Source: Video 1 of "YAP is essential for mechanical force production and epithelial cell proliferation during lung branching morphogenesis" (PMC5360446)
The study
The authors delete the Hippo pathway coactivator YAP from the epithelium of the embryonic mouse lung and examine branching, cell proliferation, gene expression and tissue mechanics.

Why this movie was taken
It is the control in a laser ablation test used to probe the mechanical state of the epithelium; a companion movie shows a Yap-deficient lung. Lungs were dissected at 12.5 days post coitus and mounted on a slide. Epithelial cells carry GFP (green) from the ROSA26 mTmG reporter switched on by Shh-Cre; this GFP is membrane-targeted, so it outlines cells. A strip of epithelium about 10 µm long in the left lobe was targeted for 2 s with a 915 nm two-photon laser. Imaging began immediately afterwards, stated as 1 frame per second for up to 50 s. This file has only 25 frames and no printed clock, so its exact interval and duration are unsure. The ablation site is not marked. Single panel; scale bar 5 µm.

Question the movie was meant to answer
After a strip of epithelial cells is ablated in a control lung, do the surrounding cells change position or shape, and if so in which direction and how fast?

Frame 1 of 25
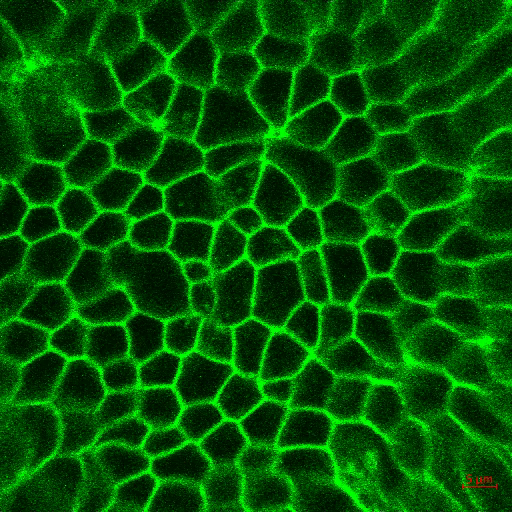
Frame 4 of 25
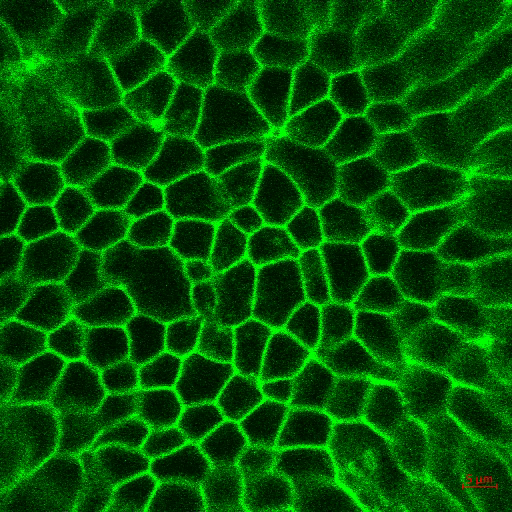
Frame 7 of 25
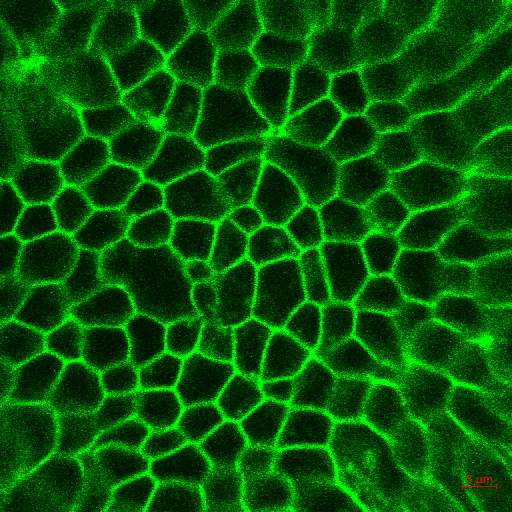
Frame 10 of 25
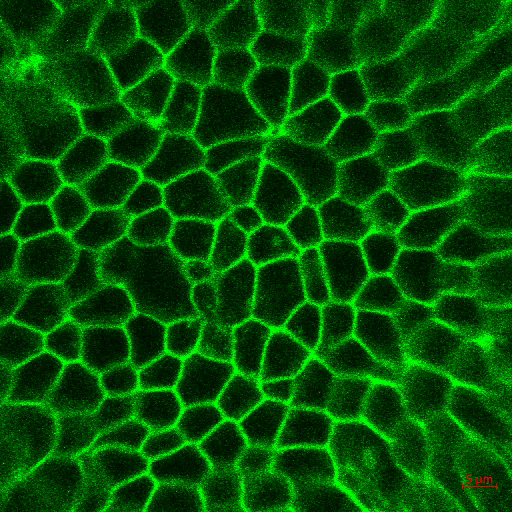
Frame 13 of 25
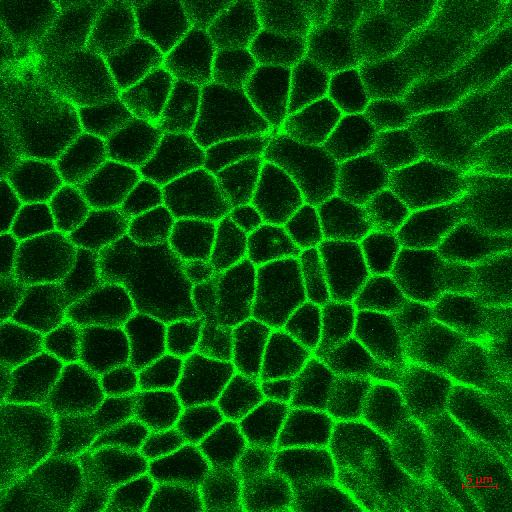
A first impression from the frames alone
Opposite edges both clear to cell interiors as the sheet spreads, so an axial shift of a curved sheet could mimic recoil. Seen: beside the bright focus, hazy grazing membrane gives way to clearer cell bodies and outlines, mostly after about frame 16. At the opposite edge, a patch of folded membrane shrinks to a ring-like form and is largely gone by frames 19-25. Junctions diverge more with distance, and typical cell outlines enlarge by several percent. Inference: a simple tilt should move the two edges to opposite relative depths, whereas here both seem to be cut further into the cells. In a domed epithelium with cell sides splayed along the radii, a small axial shift or flattening would magnify the whole cell pattern about the dome centre. That gives outward motion without any release of tension. It explains why motion grows with distance, and it matters because this is the control recoil record.

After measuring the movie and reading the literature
Wound recoil first, then slow widening of the sheet
In one film of a normal embryonic mouse lung wounded by laser, cells first move away from the wound, and later most of the visible cell pattern slowly enlarges, which could be real stretching or just a change in the depth at which the tissue is seen.

This is one movie of one lung, with no sham, no depth record and no companion movie, so the cause of the slow spreading cannot be settled.

The first reader saw two opposite edges clear while the cell pattern spread, and proposed that a curved sheet shifting in depth could imitate recoil. The spreading is real: 75% of 79 matched cells away from the wound enlarge, by a median 6% in area, and 183 of 277 squares of distant tissue enlarge. It is widespread but not uniform. The clearing is local. Beside the bright focus 8 of 16 patches clear and none become hazier; at the fold 7 of 15 clear and 5 become hazier. Across the rim, 27 of 220 patches clear but 65 become hazier.

I fitted uniform enlargement together with motion centred on the wound, and synthetic images with known motion were recovered. In frames 1-5 the wound term dominates: 0.71 pixels per frame at 60 pixels, against enlargement of 0.03% per frame. All 44 patches near the wound move outward, and only 85 of 192 distant ones. Motion therefore falls with distance, except on the left, where it stays level. The exact early enlargement depends on the assumed decay, from -0.03 to 0.08% per frame, though the better fits give the smaller values. By frames 15-25 enlargement of 0.12% per frame explains most of the fitted motion, whichever sector is left out, with a small wound term remaining near the wound.

So depth change is a poor explanation of the early recoil, and frames 1-5 best match the 0-5 s window the authors tracked, if frames are 1 s apart. It remains a live explanation of the later motion. In a simple dome, an enlarging pattern should be cut nearer the basal side and the rim should look hazier. More rim patches do become hazier, which supports a depth shift; the two clearing edges that prompted the idea have the opposite sign. Flattening, swelling and slow relaxation also remain possible.

The paper shows and quantifies recoil in Fig. 7J-R; its related supplement contains only blots. In the passages read I found no mention of the later enlargement or a correction for it. It says neighbours cover the gap, whereas a ring around the wound here grows to 1.22 times its area.

Errors from measuring curved sheets in flat images, controls before cutting and 1/r displacement after ablation are already known. What is left is a modest caution: in this movie late outward motion should not be read as recoil, while the early motion largely can be.

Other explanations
1. Axial shift of a curved sheet as the cause of ALL outward motion: not supported for frames 1-5 (about 0.05). For the LATE motion: 0.4. For: late near-isotropic growth; foci and fold fade; more rim patches become hazier than clear (65 against 27 of 220). In a radial shell a pattern that enlarges is cut nearer the basal side everywhere, so a hazier rim is the expected sign (illustrative radii). Against: top left (8 of 16) and part of the fold (7 of 15) clear, which is the opposite sign; the first reader's two clearing edges thus argue against rather than for this mechanism, if the haze is grazing basal membrane, which is not established. 
2. Cap flattening: 0.2. The toy model gives enlargement with a slightly less basal rim. For: top-left clearing. Against: a 10% radius change gives only 1-2%, and most rim change is toward haze. 
3. Real in-plane expansion, swelling or slow relaxation: 0.25. For: cell areas rise. Against: does not by itself explain the depth cues; no volume record. 
4. Tilt: 0.1 as sole cause; unequal haze between edges means a tilt component is not excluded. 
5. Tracking, bleaching or display artefact: 0.05. Mean intensity wobbles about 5% with no trend; synthetic tests pass. 
Late zero-motion point y 306, x 424 is off the en-face centre, but lateral drift moves it, so it does not decide.

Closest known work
Nearest: PMC8254216 (opened, passages): cell areas of curved epithelia are wrong when measured on a flat projection; same family of artefact, but static projections and no wound. PMC10366990 (opened, passages): recoil protocol with frames before the cut as a control for background motion and stacks before and after; same remedy, Drosophila, no magnification. PMC13033030 (opened, passages): theory of ablated planar monolayers, approximate 1/r displacement near the hole; like our early phase, no background expansion. PMC5360446 (opened): same movie, reports recoil only. PMC9536751: abstract only, airway tension and pressure. Left as new: in this one lung movie, separating the early wound term from a later enlargement and showing that the early window is little affected.

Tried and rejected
Affine-only fit mixes wound opening with enlargement. Segmentation across frames 1-25 shows no trend of area ratio with wound distance (Spearman 0.07, p=0.49). Fixed-box haze mixes transport with depth change, so moving boxes were used; those reversed my first view that the rest of the rim was unchanged. Decay exponents 0.5-2 and leave-one-sector-out fits: late result stable, early magnification sensitive to exponent. Right-half strain is anisotropic early and less so late. Expansion centre rejected because drift shifts it. Toy dome gives signs only.

